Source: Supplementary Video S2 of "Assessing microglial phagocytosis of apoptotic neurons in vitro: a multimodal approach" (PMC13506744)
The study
The authors set up assays for how primary mouse brain microglia deal with apoptotic cells. Human SH-SY5Y neuroblastoma cells (called "dead neurons") are UV-irradiated to induce apoptosis and expose phosphatidylserine, then given to microglia. In a comparison condition, Annexin V is used to cover the phosphatidylserine.

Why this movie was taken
It is the representative label-free recording of the condition without Annexin V. UV-irradiated neuroblastoma cells were added to cultured microglia. Single panel, phase contrast, no fluorescent marker; the brownish tint is not a signal. The text gives one image every 2 min over 21 h, but the file has about 311 frames, so the time per movie frame is uncertain. A small timepoint counter is at top left. No scale bar is visible; related stills used a 20x objective. No arrows identify the two cell types.

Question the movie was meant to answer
How do the microglia and the UV-irradiated cells interact over time, and can any uptake be followed without dyes?

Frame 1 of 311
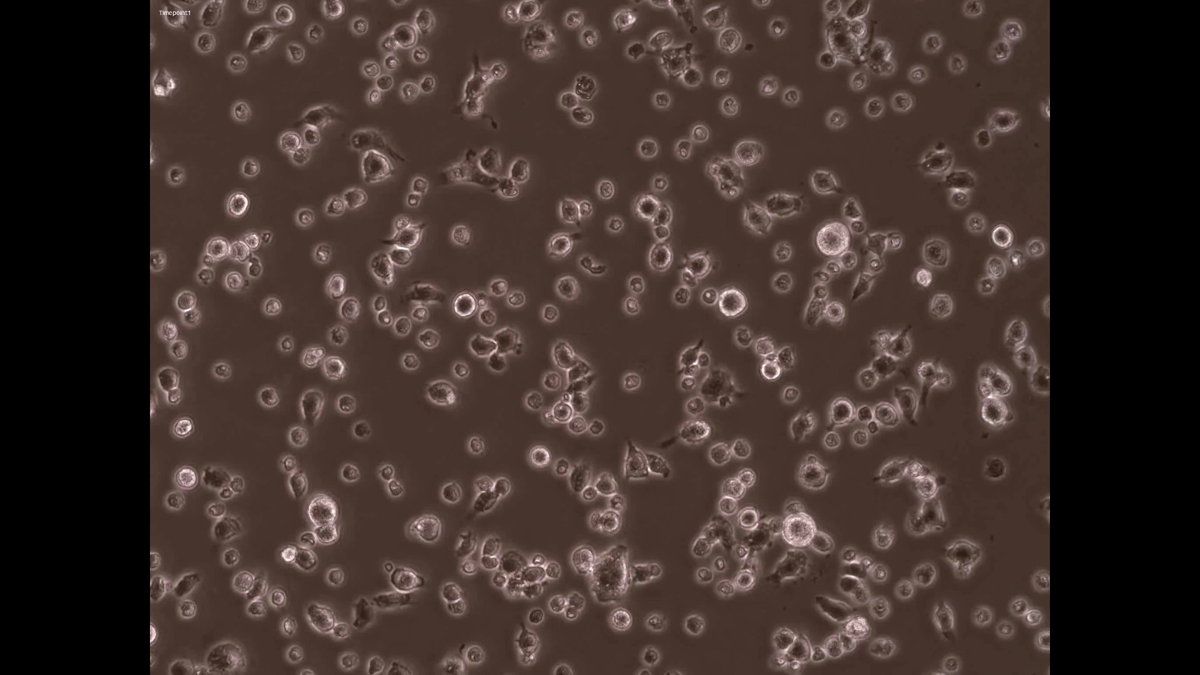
This culture sets up efferocytosis, the clearance of dying cells by phagocytes. Mouse microglia patrol by extending actin-driven protrusions. UV-damaged human SH-SY5Y cells execute apoptosis, shrink, and expose phosphatidylserine on their outer leaflet. From other work, microglia read this lipid directly or through bridging proteins such as Gas6 and MFG-E8, using receptors that include MerTK and integrins. The receptors drive a Rac-dependent phagocytic cup, and the sealed phagosome then acidifies and digests its cargo. With phosphatidylserine left uncovered here, the recording asks whether search, capture and uptake can be followed by shape and motion alone.

At the start, prey is plentiful and many contacts already exist. Spread, angular or spindle-shaped cells with short processes are probably adherent microglia. The numerous small, round, halo-edged cells, unspread and scattered singly, are probably mostly apoptotic targets, although rounded microglia could look similar. Several round cells press against spread cells or form clusters around them, consistent with tethering, but chance settling would look the same. A few much larger, granular round cells could be swollen dying neuroblastoma cells or cargo-laden phagocytes. One still image cannot separate a cell lying on a microglia from one inside it, so no uptake can be claimed yet.

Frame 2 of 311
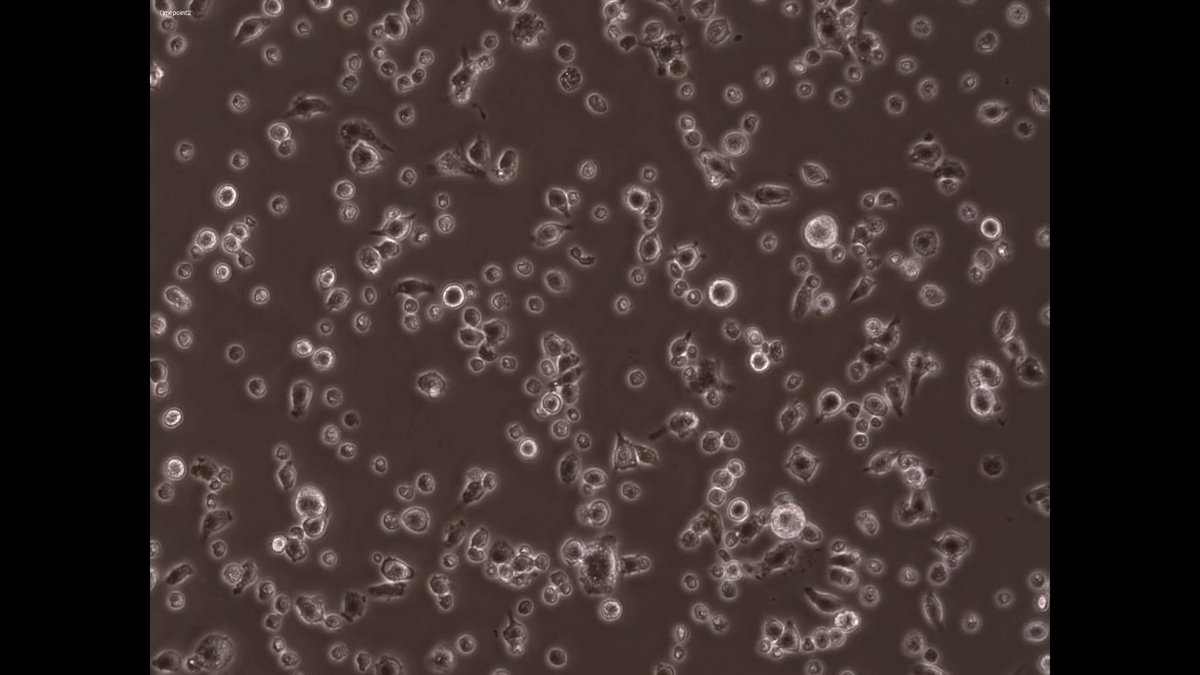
The spread cells, probably microglia, hold their anchorage while working their edges, and the small round cells, probably targets, remain loosely attached and change neighbours. The whole field slid together because the stage moved, so only movement relative to neighbours counts. Against that reference, most spindle and angular cells kept their places. One rounded cell with a smaller cell on its margin became angular, with several pointed corners. This fits actin-driven protrusion and new adhesion, though its identity is uncertain.

Small round cells shifted individually: some now touch the rim of the large ragged cell, and others gathered beneath a neighbouring cluster. Fluid drift, settling or pulling by microglial processes could each bring them there, and some may be rounded microglia moving by themselves. Many earlier contacts persist, which weakly favours adhesion over chance touching. No target is seen being enclosed, so this is still contact and probing, not demonstrated uptake.

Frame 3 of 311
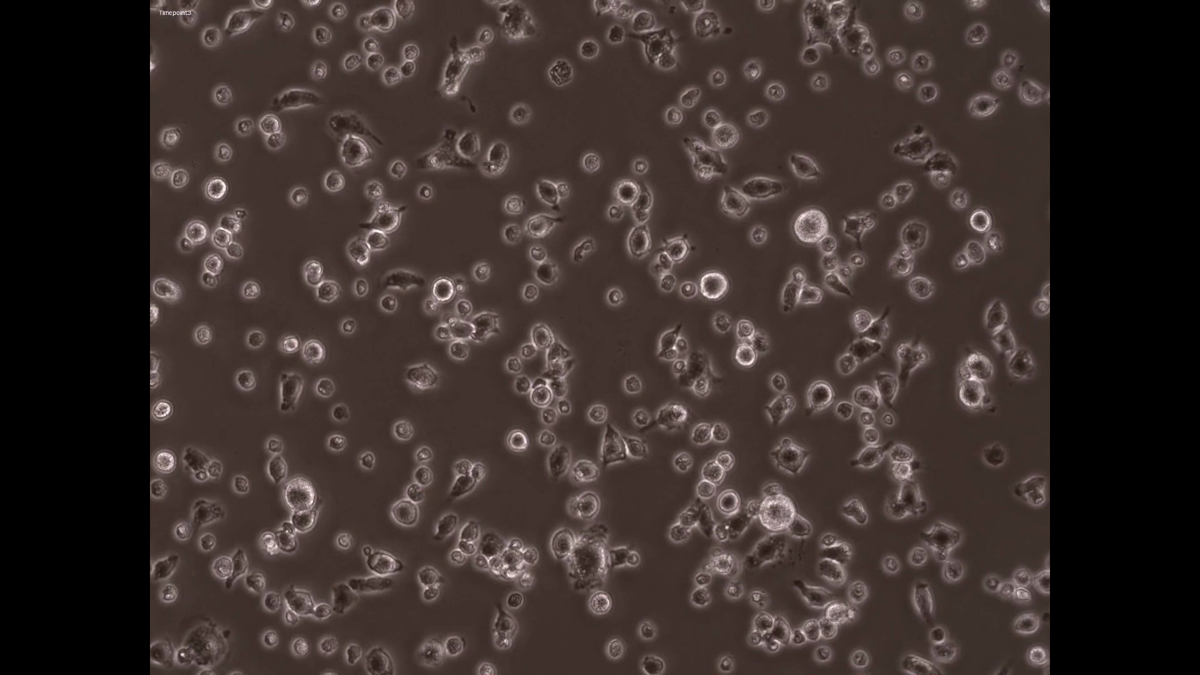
The spread cells, probably microglia, stay anchored and keep probing, while the small round cells are still redistributed among them. After discounting another whole-field shift, a small round cell now lies at the tip of a spread cell's long process, where there was none before. The process could have snagged it, but drift would look the same.

One round, haloed cell flattened into an elongated shape against a neighbouring spindle cell. This is what a live cell settling and adhering would do, so it was probably a rounded microglia. It strengthens the caution that round shape alone does not identify a target.

Beneath the huge granular round cell, a tight group of small cells has given way to a broader cell with a pale, frilled margin, suggesting membrane ruffling. Engulfment, stacking and simple dispersal all remain possible, since several small cells still lie beside it. The angular cell still carries its small partner outside its edge, so that contact lasts without visible enclosure.

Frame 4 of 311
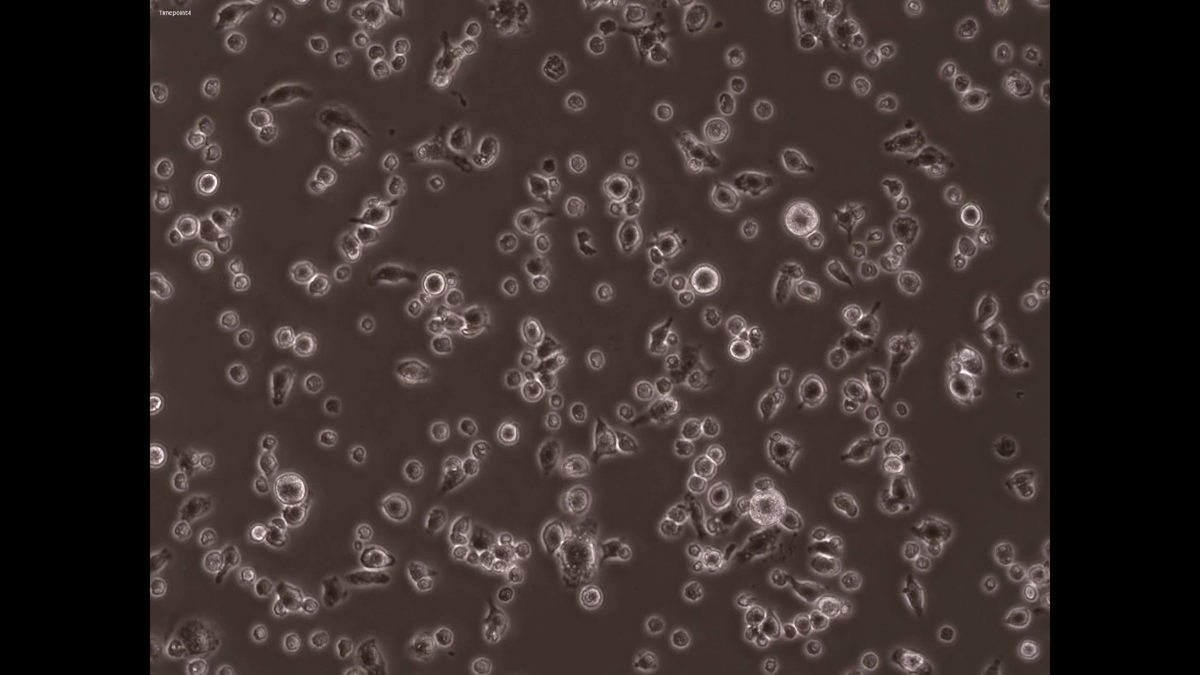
The cells appear to fall into two mechanical groups: anchored cells reshape in place, while poorly attached round cells are reshuffled. A short chain of small round cells has mostly broken up, leaving its largest member behind. New round cells now lie beside a nearby spindle cell that already carried two, and others sit above a neighbouring elongated cell. Their paths across the gap are too long to trace, so medium currents could have delivered them without any active capture.

The spread cells, probably microglia, keep remodelling. One triangular cell has drawn in a corner and lengthened, and an angular cell in a cluster has lost its spiky corners and gained a bright curved edge. This fits actomyosin retraction with a lifted or ruffling margin, though a phagocytic cup cannot be inferred.

The huge ragged cell keeps its frilled border, and the small cell at the tip of its side neighbour remains outside. That persistence supports tethering, but uptake is still not shown.

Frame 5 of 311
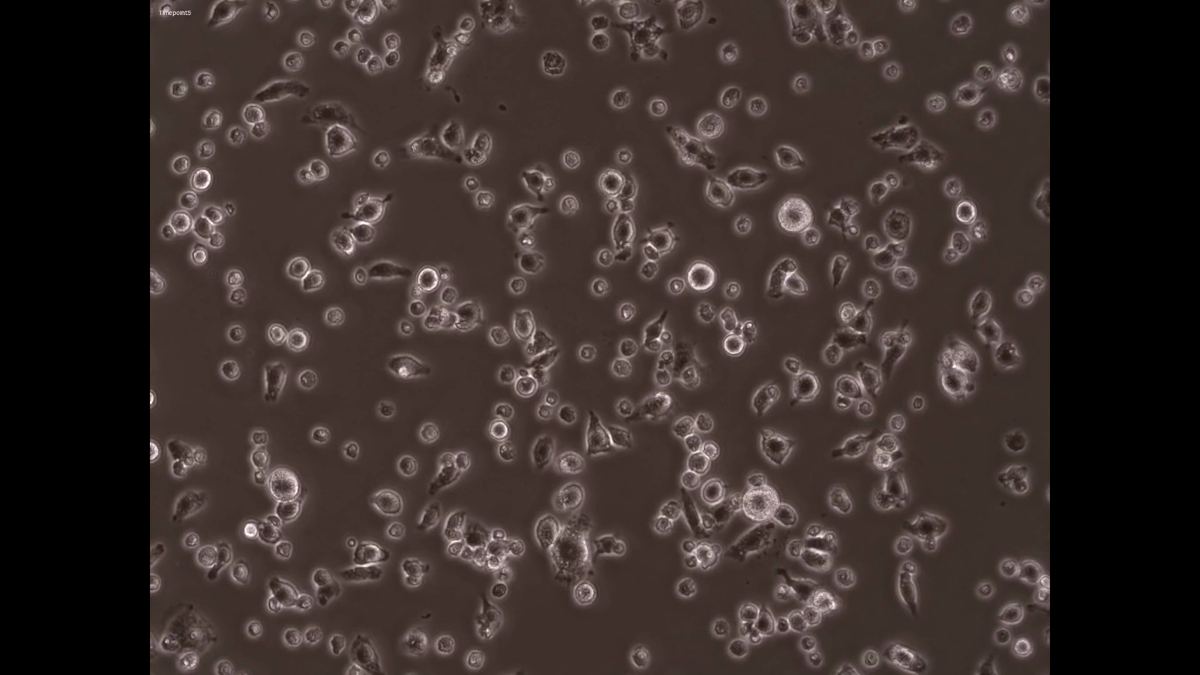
The spread cells, probably microglia, keep reshaping around fixed anchor points, and one again shows a sign that could belong to cargo handling. An isolated lens-shaped cell regains a compact, phase-bright spot that it also showed at its margin in the first two frames and that dimmed in the last two, and it has drawn one end into a point. No round cell was touching it in the previous frame, so this is not a fresh capture. A small body resting on or inside the cell, a vacuole, or a dorsal ruffle would all look the same; whether the spot persists or moves with the cell will help.

Nearby, a small round cell, probably a target, now abuts the end of a dark spindle cell and looks oval. It was probably the one lying just short of that tip before. The spindle barely moved, so drift followed by sticking explains this as well as active capture.

A bipolar cell has extended blunt-tipped processes, consistent with actin-driven probing, while the small cell on its shoulder stays outside. Elsewhere, loose round cells are still being reshuffled.

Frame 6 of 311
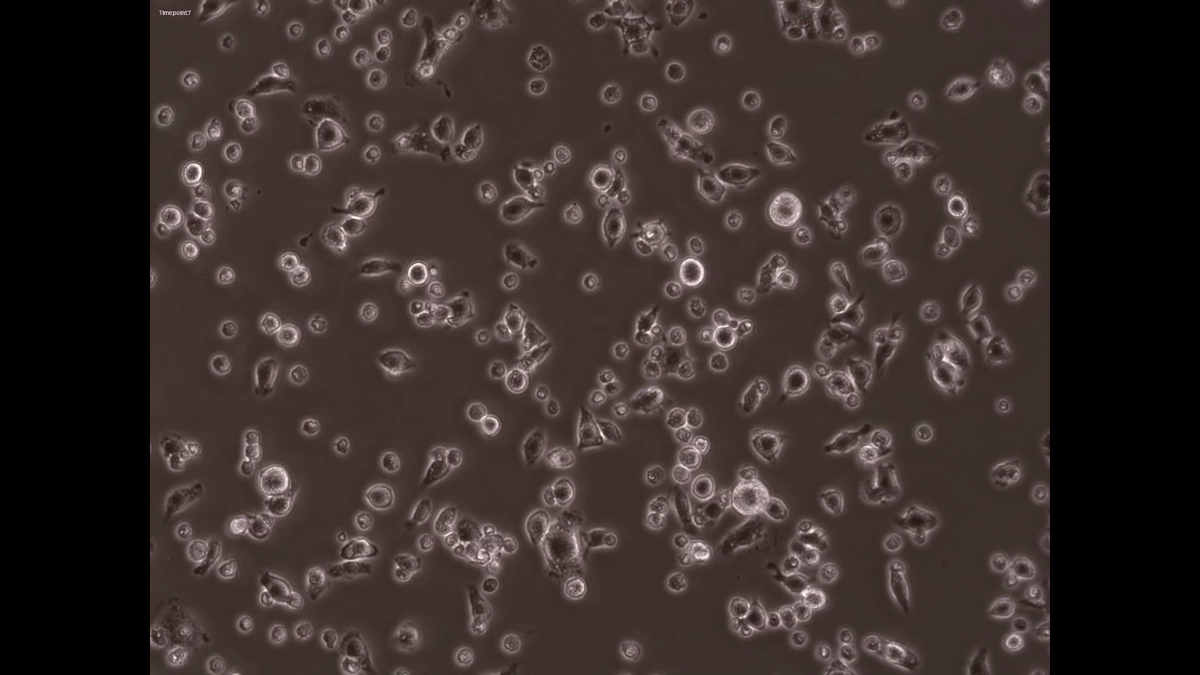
The spread cells, probably microglia, change shape quickly, and the possible cargo sign from the last note flickers. The lens-shaped cell keeps its pointed ends while its bright spot has dimmed once more, as it did in frames 3 and 4. A spot that comes and goes fits a small body or ruffle shifting in focus on the surface at least as well as a retained engulfed target. The counter jumps from 5 to 7, so this step may span two imaging intervals.

A spiky cell now shows a similar compact bright spot while small cells remain beside it. It deserves the same caution.

Elsewhere, a ragged cell has drawn its trailing edge into a compact oval, consistent with actomyosin retraction. A wedge-shaped cell against an elongated neighbour has become round and haloed, probably by loosening its adhesion, so cells can round up as well as flatten. At the end of another elongated cell, a small body that seemed within the outline now bulges from the tip, favouring attachment over enclosure. Uptake remains undemonstrated.

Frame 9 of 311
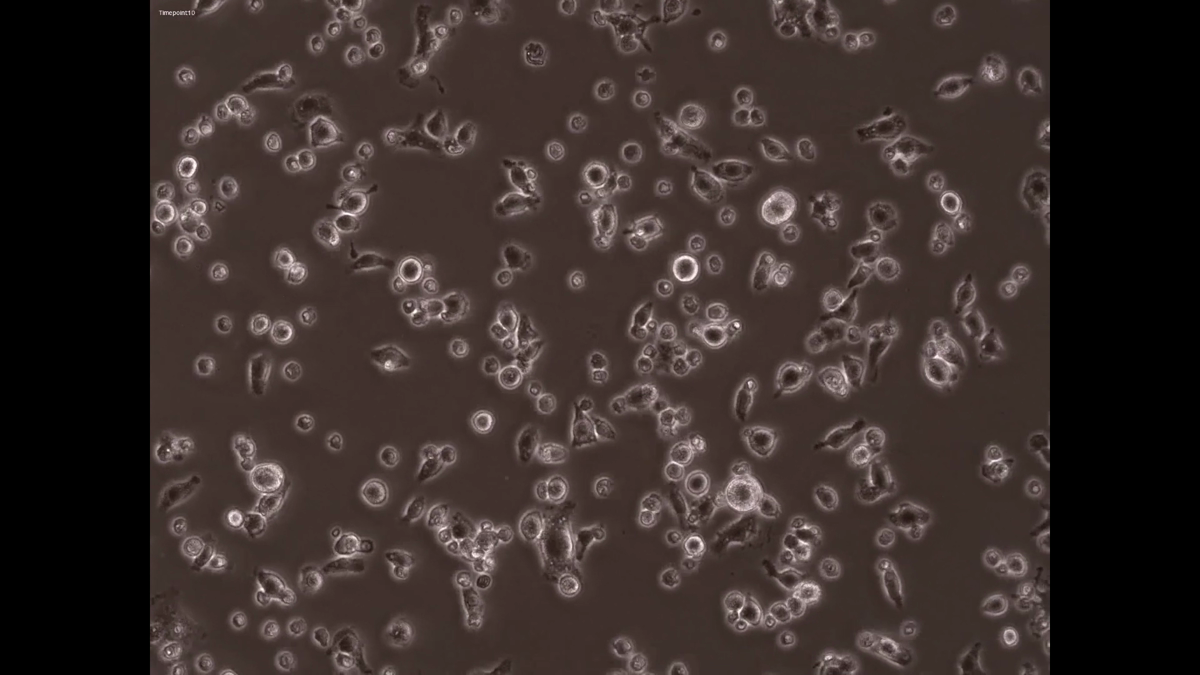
The spread cells, probably microglia, now give the first stepwise hint of capture. A rounded cell with a tail put out a short process toward a nearby small round cell, and the gap between them closed progressively until the small cell sat against its shoulder. A slow, directed approach that then holds fits adhesion followed by actomyosin pulling better than a random jump, though drift onto the process is still possible.

In a neighbouring cluster, a bright round cell ringed by smaller ones flattened into a tapered shape over the interval. Its halo weakened as it spread, so it was probably a live, adhering phagocyte rather than a target. Its small partners stay outlined at its margins, so they remain outside.

By contrast, one of two touching round cells vanished abruptly while its partner did not visibly enlarge, favouring detachment over engulfment. The spiky cell keeps a bright spot, but it shifts position, so internal cargo and surface ruffle remain unresolved.

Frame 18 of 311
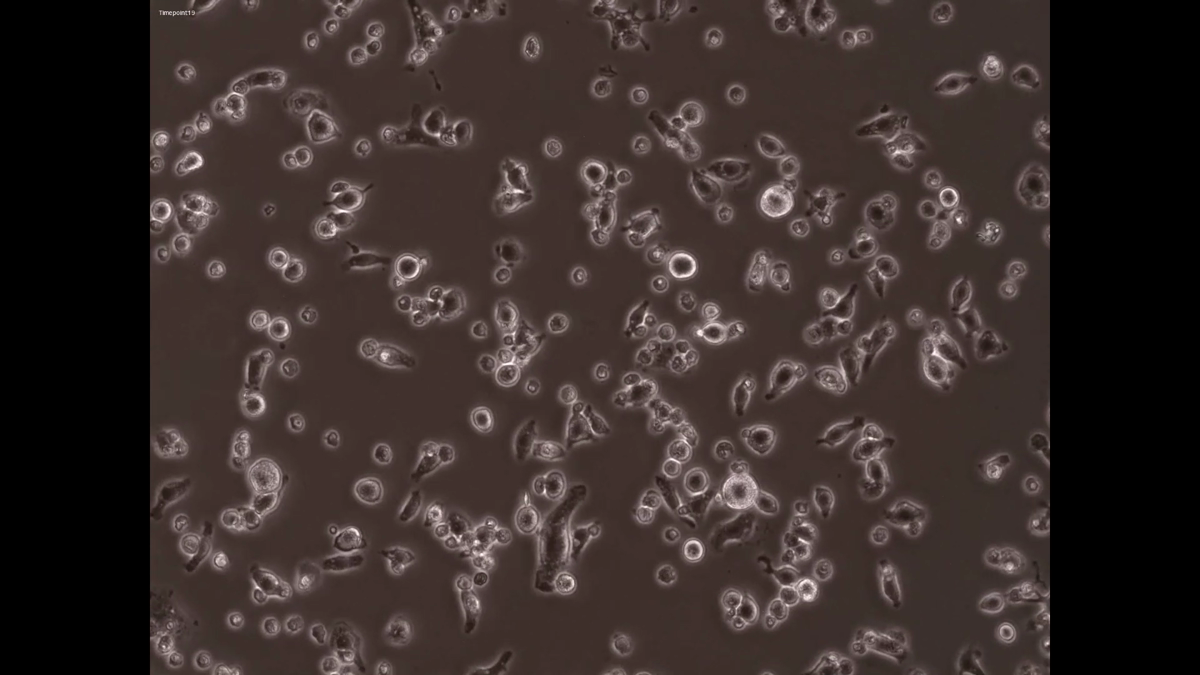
The spread cells, probably microglia, now hold small cells at their ends over many frames, the most sustained capture so far. The lens-shaped cell gained a small round partner at one end early in the interval and kept it, which fits adhesion better than chance contact. The partner is still outlined, so it is probably tethered. The cell's bright spot, which had come and gone, now stays bright throughout and shifts from the margin toward the cell's middle. A vacuole or internal cargo is possible again, and so is a small body riding on top.

A columnar cell is another uptake candidate: a small cell reached its tip and soon looked like a bulge continuous with the cell body. This could be an early phagocytic cup, but overlap looks the same. A bright round cell then appeared abruptly at its opposite end, more consistent with drift and sticking.

The large ragged cell stretched into a narrower, blunt-ended column, consistent with polarised protrusion and actomyosin contraction, while a small cell stayed outside its base. Completed engulfment remains unshown.

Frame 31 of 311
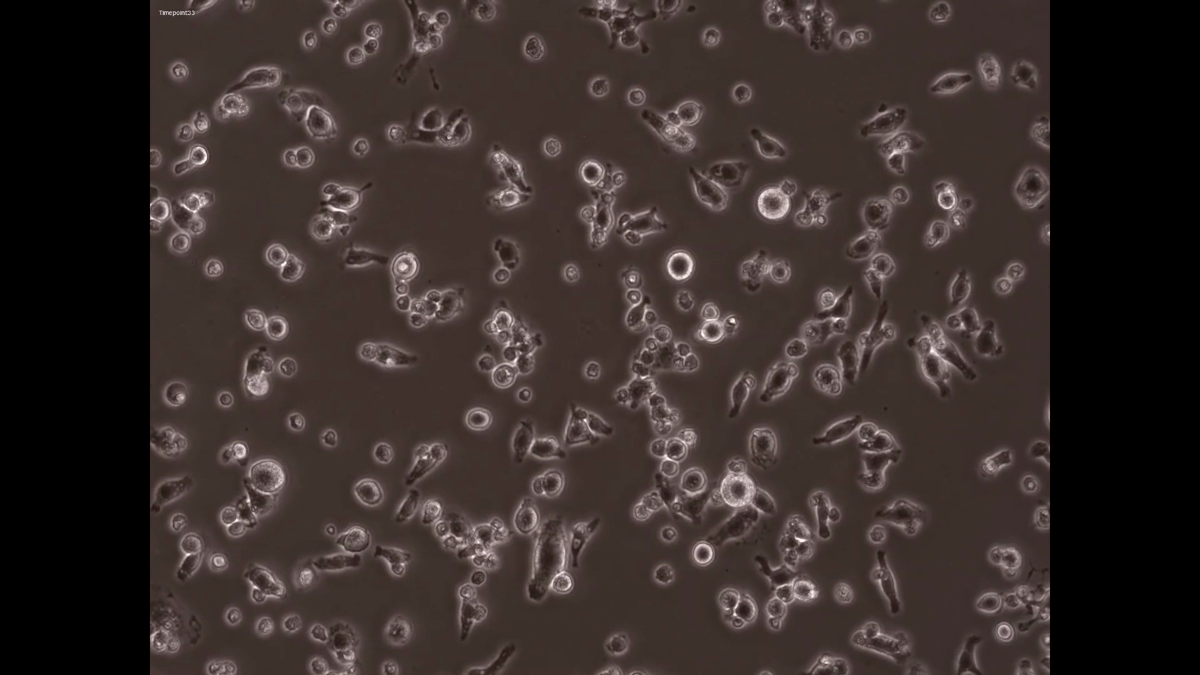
The spread cells, probably microglia, are bringing held bodies closer while still probing outward. The columnar cell gives the strongest cup-like sequence yet: the bright round cell at its lower end moved up onto it in the first few frames while the column shortened, and then stayed there. Actin-driven wrapping with myosin contraction would do this, but the round cell keeps its full size and an unbroken rim, so it may only lie on top. The lens-shaped cell still holds its outlined end partner, and its inner bright spot has persisted through the interval while slipping from the middle back toward the margin, as a body on the surface or a vacuole could.

A second cell shows why caution is needed. In an upright spindle, a bright body that lay within the outline near the tip slid to the flank and is becoming a separately outlined round body.

Search continues too. A slender cell pushed out a long, thin process with a small round cell on its flank, and a paired cell nearby grew pointed ends. One loose round cell reached a spindle's tip without any visible process pulling it, favouring drift or self-propulsion over capture. Digestion or disappearance of an enclosed target is not yet seen.

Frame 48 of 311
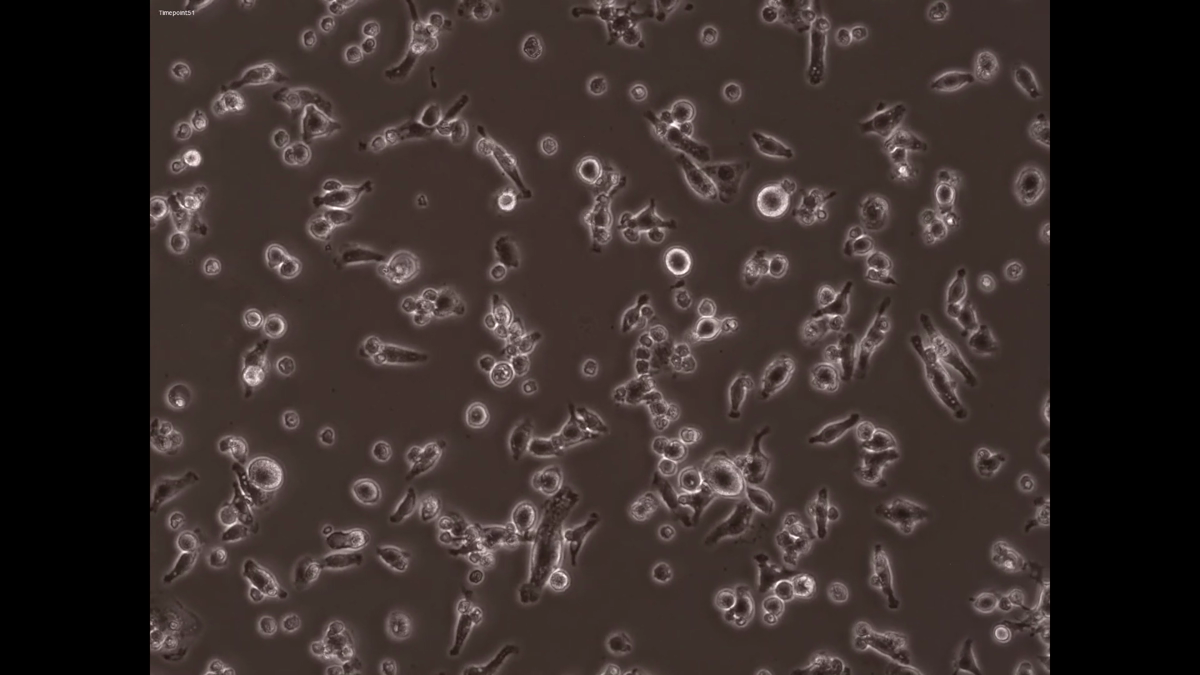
The spread cells, probably microglia, now give a clear capture sequence whose ending is unclear. An upright spindle extended its tip until it touched a round body that had been lying still beyond it, and within about three frames the body was drawn back with the shortening tip. Its rim could then be followed beside the tip for most of the remaining interval and is only hard to trace in the last frame, while a smaller body on the flank stays outlined. Actin-driven protrusion followed by myosin-driven pulling fits the capture well; cup closure is possible, but the body may simply lie over or under the spindle.

Two earlier candidates weaken. In the lens-shaped cell, the bright spot moved to the end where the first partner sits and became a second outlined body, so it was probably never a vacuole. The columnar cell now extends a thin tail beyond its bright body, whose rim remains unbroken, as expected if the column runs beneath it.

An isolated oval cell moved to the huge granular round cell and stretched along its edge. The huge cell then lost its bright halo and became broader, which could reflect spreading, failing membrane integrity or pulling by neighbours. Attraction to released "find-me" signals, such as nucleotides, is only a guess. Two adjacent spindles also lengthened and show small bright granules, possibly vesicles.

